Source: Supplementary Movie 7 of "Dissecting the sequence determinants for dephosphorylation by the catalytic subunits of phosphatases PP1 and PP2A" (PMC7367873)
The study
The authors ask which phosphorylated sites the phosphatases PP1 and PP2A act on, using peptide libraries and proteomics. One candidate substrate is GAB2, a docking protein that links receptor tyrosine kinases to downstream signalling. They film GAB2 in living cultured human cells given different treatments.

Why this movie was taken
It is the growth factor (EGF) condition in SW-480 cells, an epithelial cancer line; companion movies show two peptide treatments and other cell lines. Cells were transiently transfected with GAB2 tagged with the red fluorescent protein mKate2, shown here in grey (brighter means more tagged GAB2), and serum-starved for 45 min to 1 h before imaging. EGF in starvation medium was added after frame 3 (45 s), final concentration 100 ng/mL. Single panel, live confocal imaging, one frame every 15 s; the printed clock runs from 0 to 720 s. Scale bar 25 µm.

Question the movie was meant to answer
Does the distribution of tagged GAB2 within the cells change after EGF is added, and if so, where and when?

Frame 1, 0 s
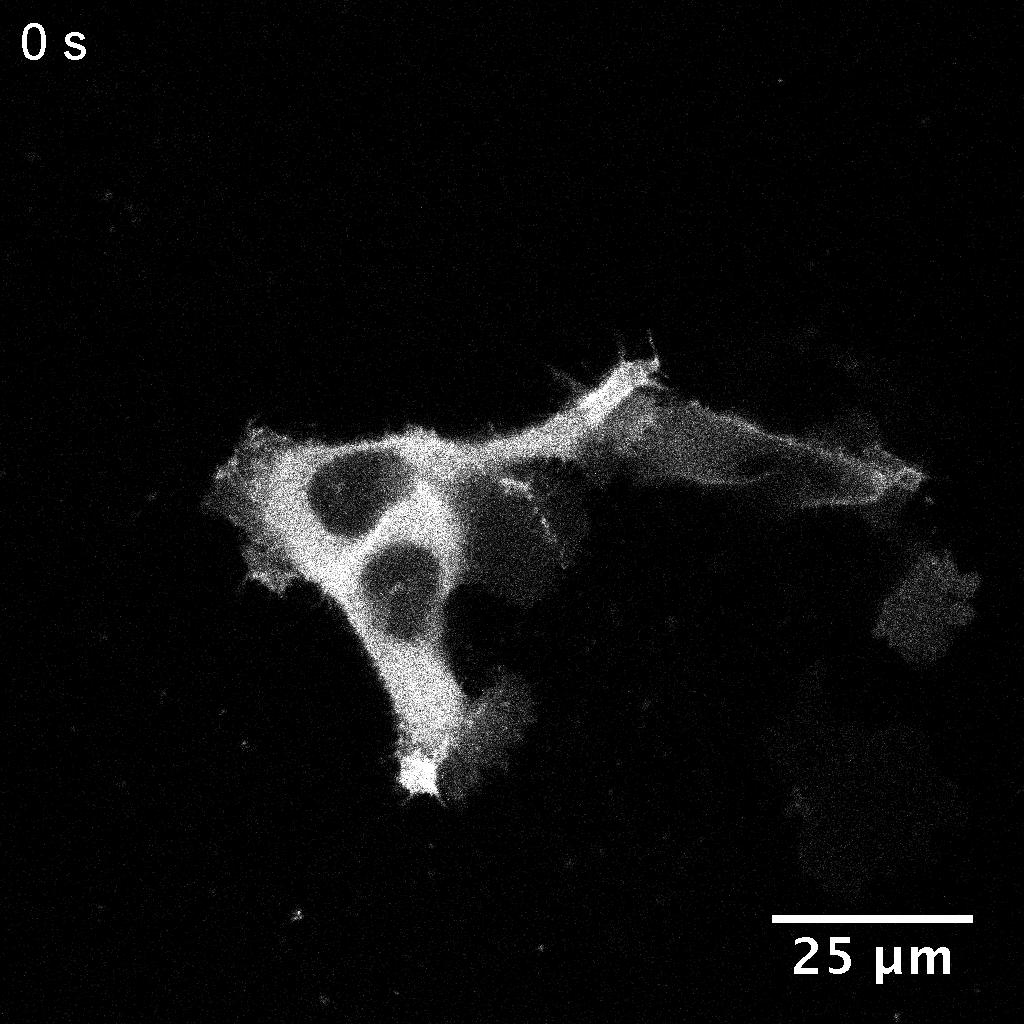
GAB2 is a docking protein without enzymatic activity of its own. From other work, it reaches activated EGF receptors mainly through the adaptor GRB2, its PH domain can bind the PI3K product PIP3 in the plasma membrane, and its phosphorylated tyrosines recruit PI3K and SHP2, which amplify PI3K–AKT and RAS–ERK signalling. Serine/threonine phosphorylation, partly by letting 14-3-3 proteins bind, holds GAB2 off the receptor complex, so phosphatases that remove those phosphates could favour its recruitment. The experiment asks whether EGF, still to be added, moves GAB2 from cytosol to membrane.

In these starved SW-480 cells, most tagged GAB2 is now in the cytosol: it fills the brightest cell body evenly and is largely kept out of the two nuclei, which may belong to one binucleate cell or two tightly apposed cells. Some GAB2 is already peripheral. The dimmer elongated neighbour has a brighter rim and tip, and the strong expresser has an intense lower tip and fine, filopodia-like protrusions. This may reflect residual PIP3 or adhesion signalling, although thick or folded cell edges would also look brighter. Expression varies widely, as expected after transient transfection, and a large cytosolic pool could mask modest recruitment in the brightest cells.

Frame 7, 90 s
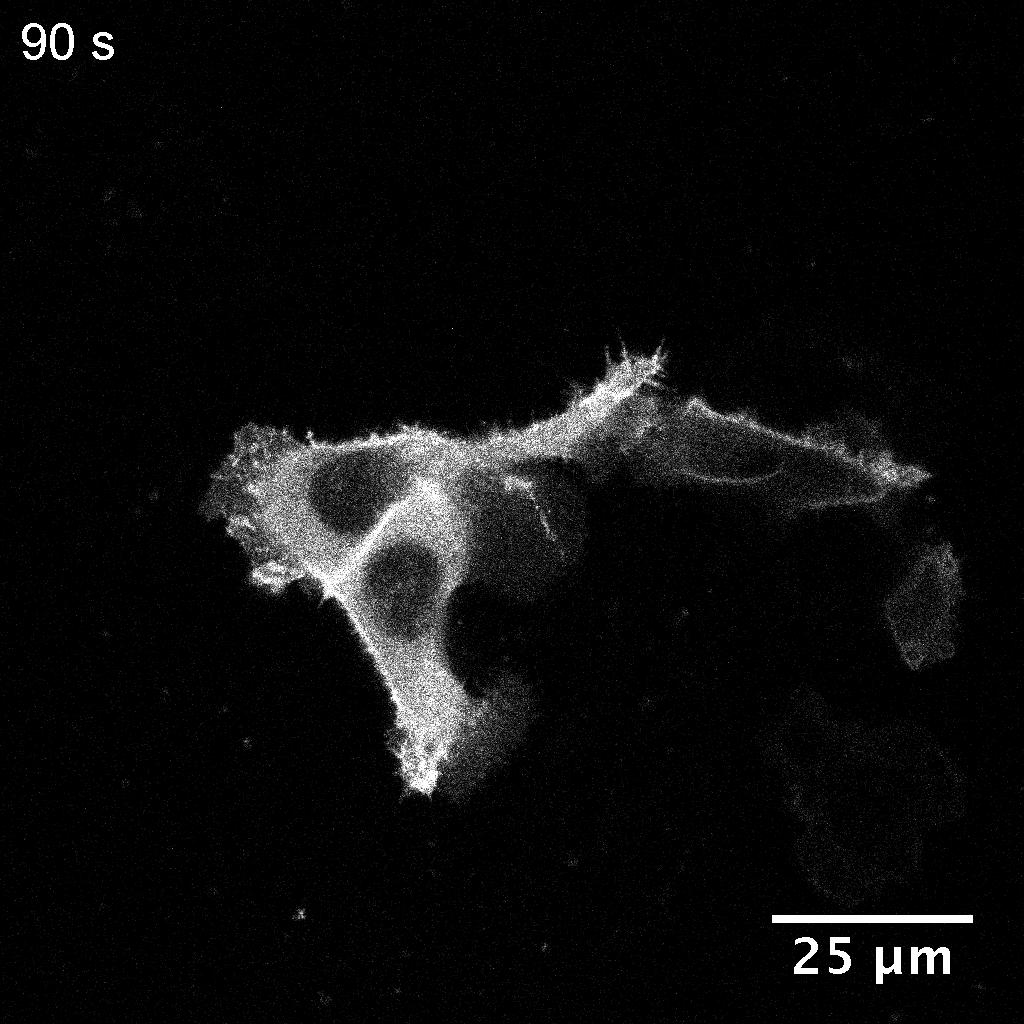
GAB2 is moving from the cytosol to the plasma membrane. EGF went in around 30–45 s on the clock. The cytosol of the strong expressers begins to dim by 60–75 s and has lost about a fifth of its signal by 90 s, when GAB2 outlines their smooth flanks as a thin rim. The elongated neighbour's interior loses nearly half, and it and the small separate cell gain sharper rims. A large, very faint cell apart from the group responds too: its centre empties by about half while its broad margin brightens slightly. Total signal over the cells changes by only a few percent, so GAB2 is being redistributed, not simply bleached.

This speed fits capture of existing GAB2 rather than new synthesis: active EGFR probably recruits it through GRB2, with PIP3 binding by the PH domain adding to its retention. GAB2 also marks ruffle-like folds on the broad outer edge, where EGF-driven actin remodelling is likely, though stacked membrane exaggerates the signal there.

A sharper line between the two nuclei, ending at a notch in the outline, now favours two apposed cells over one binucleate cell. The bright streak on the dim neighbour, with spots trailing from it, predates EGF and hardly changes.

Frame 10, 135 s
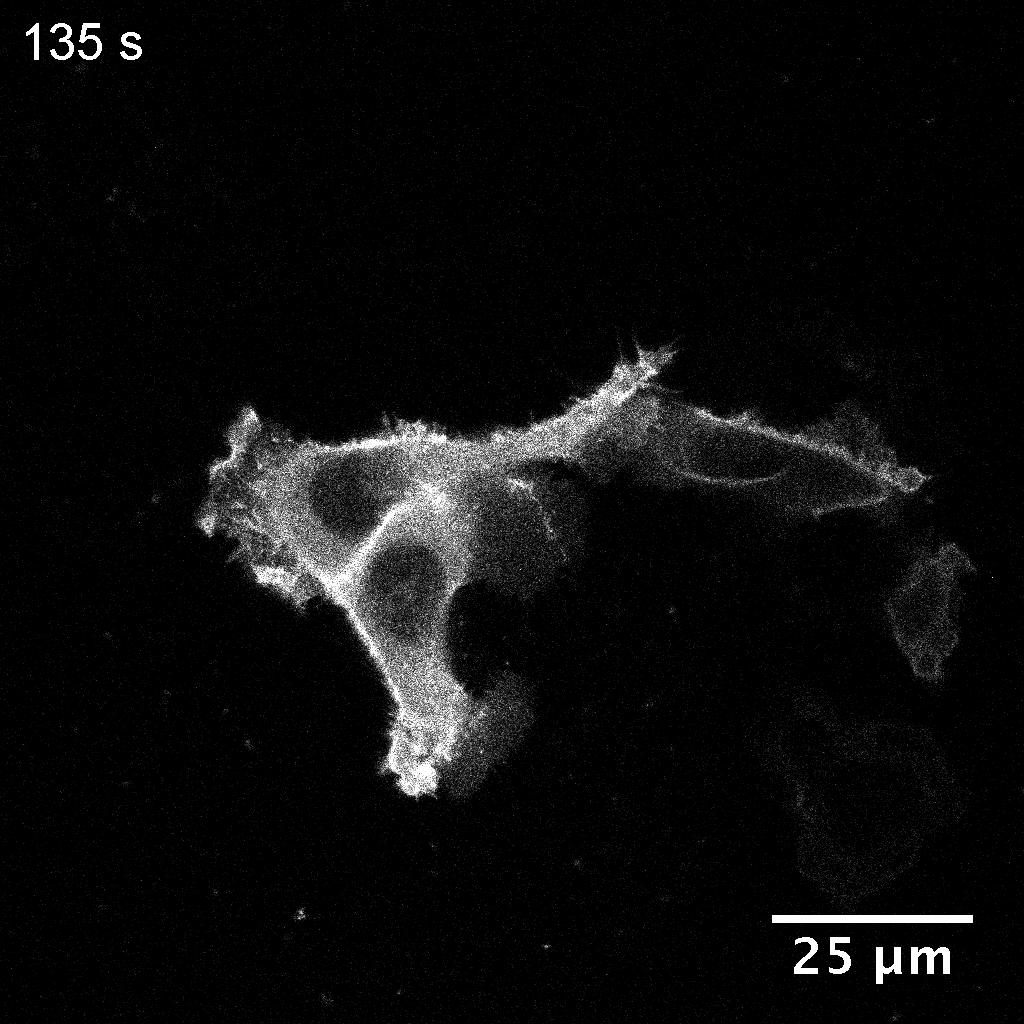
The cells are now remodelling their edges while GAB2 stays on the plasma membrane. From 105 s the broad outer lamella of one strong expresser pushes out a corner, which by 120–135 s has become a bright, folded ruffle, and the lower tip of its neighbour widens into a ruffled pad. The small separate cell also extends a corner. EGF is known to drive such ruffling through PI3K and Rac, which activate Arp2/3-dependent actin branching; that is probably happening here, and tagged GAB2 could add to it by recruiting more PI3K, though this movie cannot show that.

Recruitment itself advances more slowly: the cytosol dims a little further while the smooth flanks and the contact between the two cells stay sharply outlined. Those flanks are better evidence for membrane binding than the ruffles, where folds stack membrane. Much GAB2 remains cytosolic in the strong expressers, possibly because overexpression exceeds the available docking sites.

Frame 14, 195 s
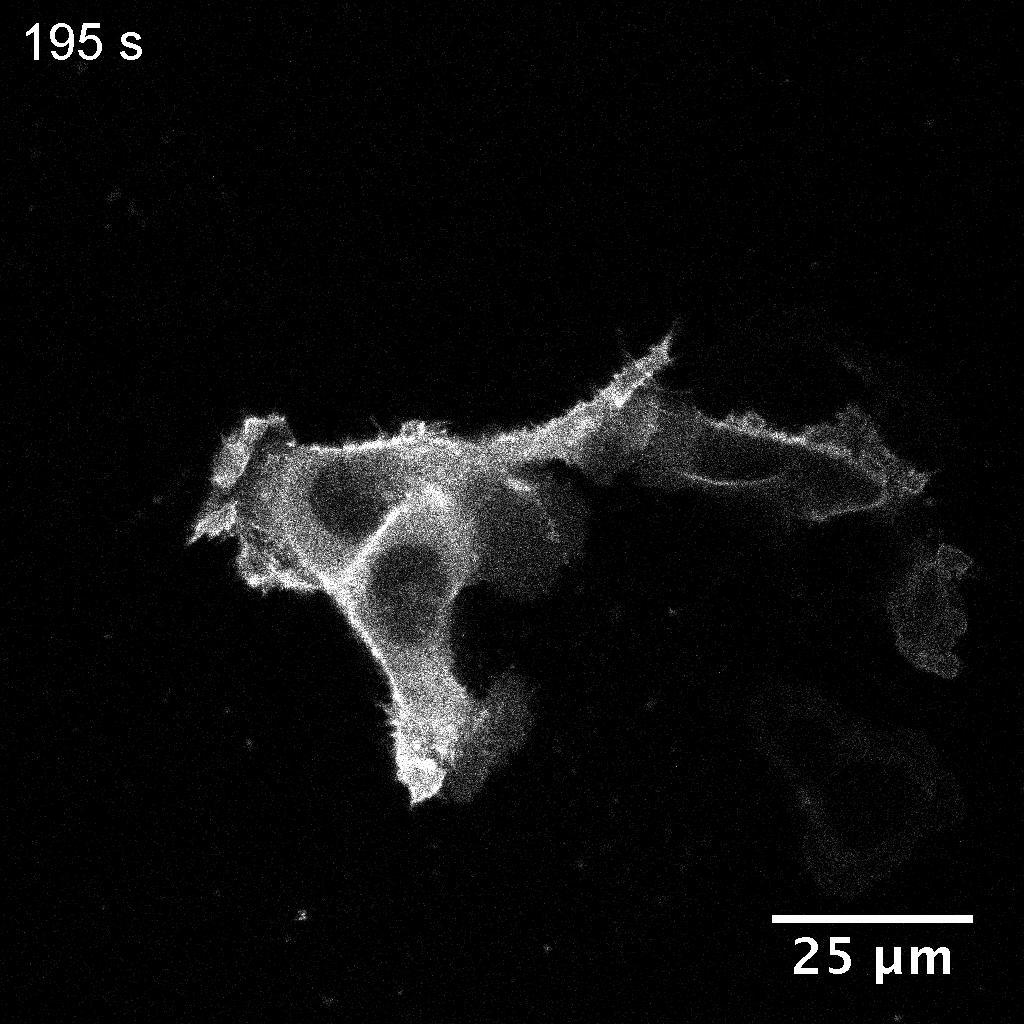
The strong expresser is now reorganising its ruffles, while GAB2 recruitment looks close to a plateau. Across its broad lamella, the scattered folds and streaks seen at 135 s merge into a few wide lobes by 180–195 s, each rich in GAB2. A darker strip separates one lobe from the cell body, probably because the lamella there is too thin to hold much cytosol. Such merging suggests that actin assembly is being concentrated at a few edge sites, perhaps where PI3K and Rac activity is highest, though actin itself is unlabelled.

The response is not confined to this cell: the long arm draws its splayed end into one pointed tip a few micrometres further out, and the small separate cell broadens its lower end at 180 s.

The flanks and the cell–cell contact stay outlined, but their contrast with the cytosol changes little, so capture and release of GAB2 may be nearing balance. No clear cytoplasmic puncta accumulate, giving no sign so far that much GAB2 has followed receptors into endosomes.

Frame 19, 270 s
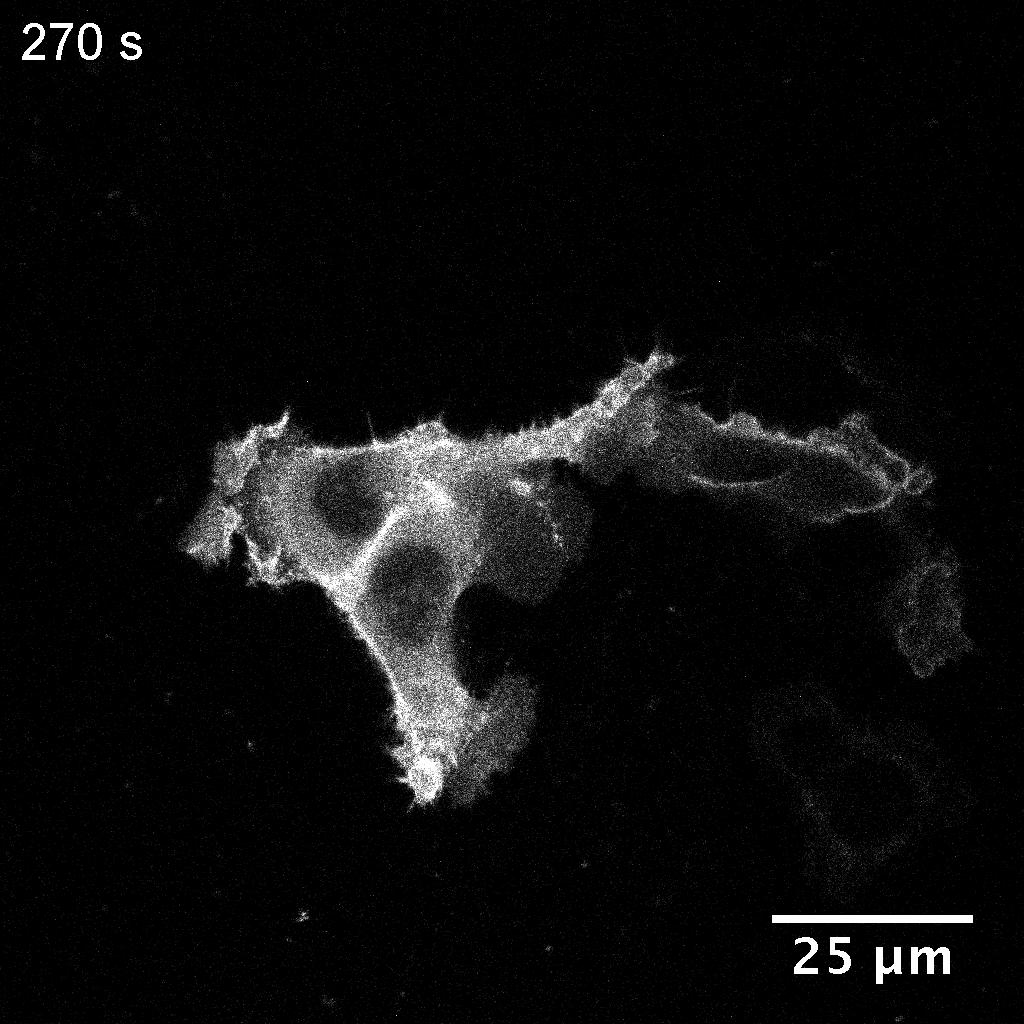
GAB2 stays at the plasma membrane while the cells keep turning over their edges, so recruitment now looks like a sustained steady state. The smooth flanks and the contact between the strong expressers remain outlined, and their cytosol dims little further. The dim neighbour does the opposite: it shows no nucleus in this plane and is by now roughly a third brighter than before EGF. It is probably a thin sheet, mostly membrane with little cytosol to lose, so captured GAB2 raises its whole signal. Likewise the large faint cell holds GAB2 in a broad margin around two emptied centres.

At the broad lamella, one pointed lobe spreads into a fan by 270 s while the edge beside it withdraws, opening a notch; the neighbouring lobe becomes more ragged and sends up a spike. Local actin assembly and retraction are probably alternating here. The long arm's single tip blunts and sprouts fine spikes, the lower tip compacts into a GAB2-rich knob, and the elongated neighbour has two rounded loops at its far end by 270 s.

On the dim neighbour, the row of spots trailing from the old streak, present before EGF and fainter by 195 s, regains its contrast. Its early presence and alignment favour a cell border or membrane fold over endosomes.

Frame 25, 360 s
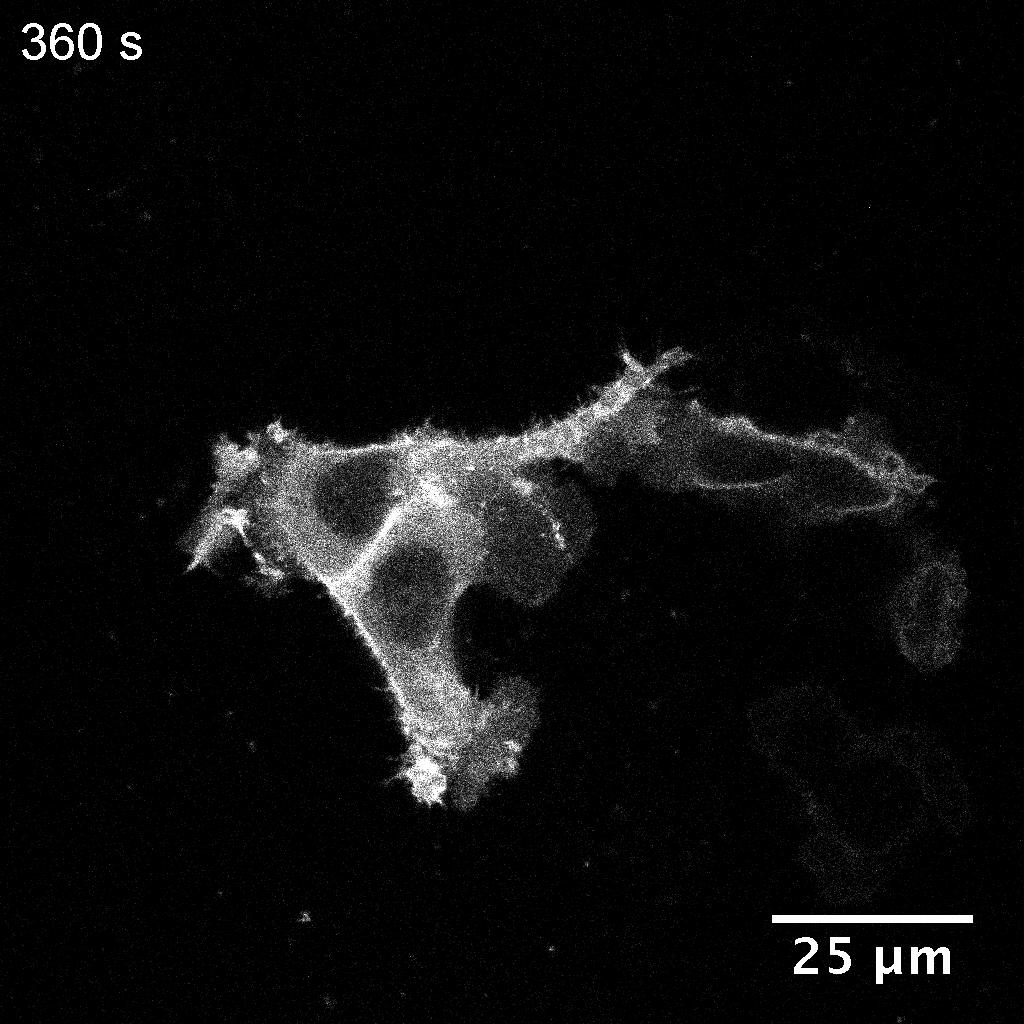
GAB2 stays on the plasma membrane about five minutes after EGF, while the cells shift from broad ruffling toward narrower, more pointed edges. The flanks and the contact between the strong expressers remain outlined against a cytosol that hardly changes. From other work, AKT phosphorylation of GAB2 uncouples it from ErbB receptors, and 14-3-3 binding disrupts its link to GRB2 (PMC4812247), but no net release is visible yet.

On the broad lamella, the fan first reaches outward, then narrows by 345–360 s into a pointed tongue with a bright edge, while the neighbouring lobe shrinks and loses its spike. The sheet is probably folding or retracting around surviving actin bundles, so its brightness partly reflects stacked membrane. The long arm's tip forks by 330 s, the elongated neighbour's outermost loop narrows to a point while a second loop persists behind it, and the small cell rounds into a smoother oval.

The dim neighbour's row of spots brightens in place, still favouring a border or fold. A few separate spots also appear inside the neighbour from about 315 s, and new patches on the dim lobe beside the lower tip by 345–360 s. The patches are probably small ruffles; the spots could be folds or vesicles.

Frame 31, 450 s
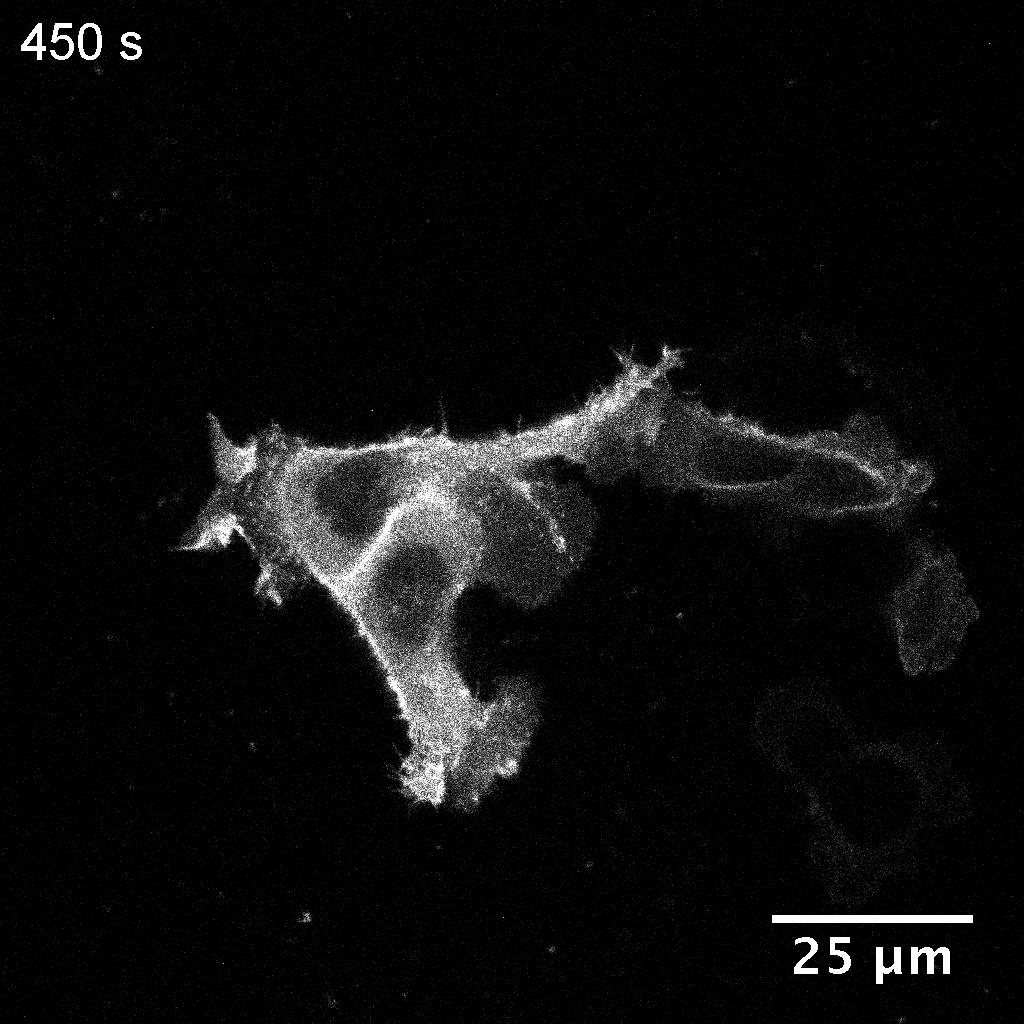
GAB2 remains on the plasma membrane nearly seven minutes after EGF, with no clear net release: the smooth flanks and the contact between the two strong expressers stay outlined, and their cytosol barely changes. This steady outline probably hides continuous exchange, with active receptors and PIP3 recapturing GAB2 as it dissociates.

The edges keep remodelling. On the broad lamella, the tongue fills out around 405–420 s and then sharpens into an outward point, the neighbouring lobe sends up a tapered spike by 450 s, and a smaller lobe below narrows to its own tip. Sheet retraction around actin bundles could produce these points. A filopodium-like process forms on the upper flank from about 405 s, while the GAB2-rich lower knob loosens into a broader, dimmer pad. The elongated neighbour's tip rounds into a small loop, and the small cell pushes out a side corner.

The dim neighbour's row of spots now reads as a more continuous line, as a border or fold would. Away from that line, scattered small spots become clearer inside the neighbour by 435–450 s. These could be GAB2 on internalised receptors or small folds of its membrane; the movie has no endosome marker to tell them apart.

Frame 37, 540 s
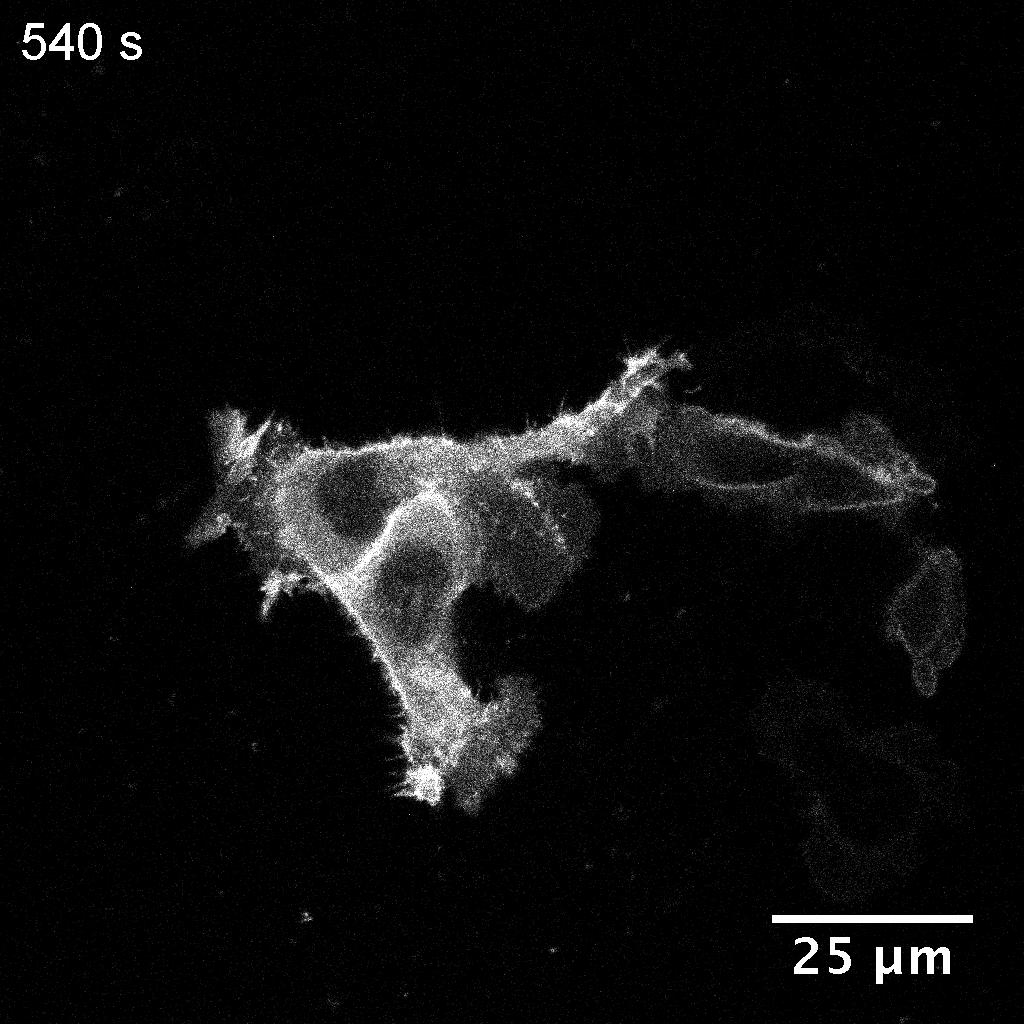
GAB2 is still held at the plasma membrane about eight minutes after EGF: the smooth flanks and the contact between the strong expressers stay outlined, with no general rebound of cytosolic signal. One area departs from this: just below its nucleus, the lower strong expresser's cytoplasm brightens by about a tenth from 450 to 540 s. If feedback is releasing GAB2, recapture is still keeping pace elsewhere.

Edge activity is shifting between sites instead of stopping. On the broad lamella, the upper spike widens into a blunt lobe by 495–510 s, then folds into bright, slanted ridges, while the outward tongue shortens and dims, and the smaller lower lobe extends a hooked tip. Local actin assembly and retraction probably account for this switching. The lower pad compacts again into a GAB2-rich knob, leaving fine spikes beside it that could be retraction fibres or filopodia.

The elongated neighbour's loop flattens into a narrow oval, and the small cell pushes out a rounded, GAB2-rimmed bud by 525–540 s, either a small lamella or a pressure-driven bleb. The dim neighbour's line stays in place but looks beaded again, and the scattered spots inside it persist.

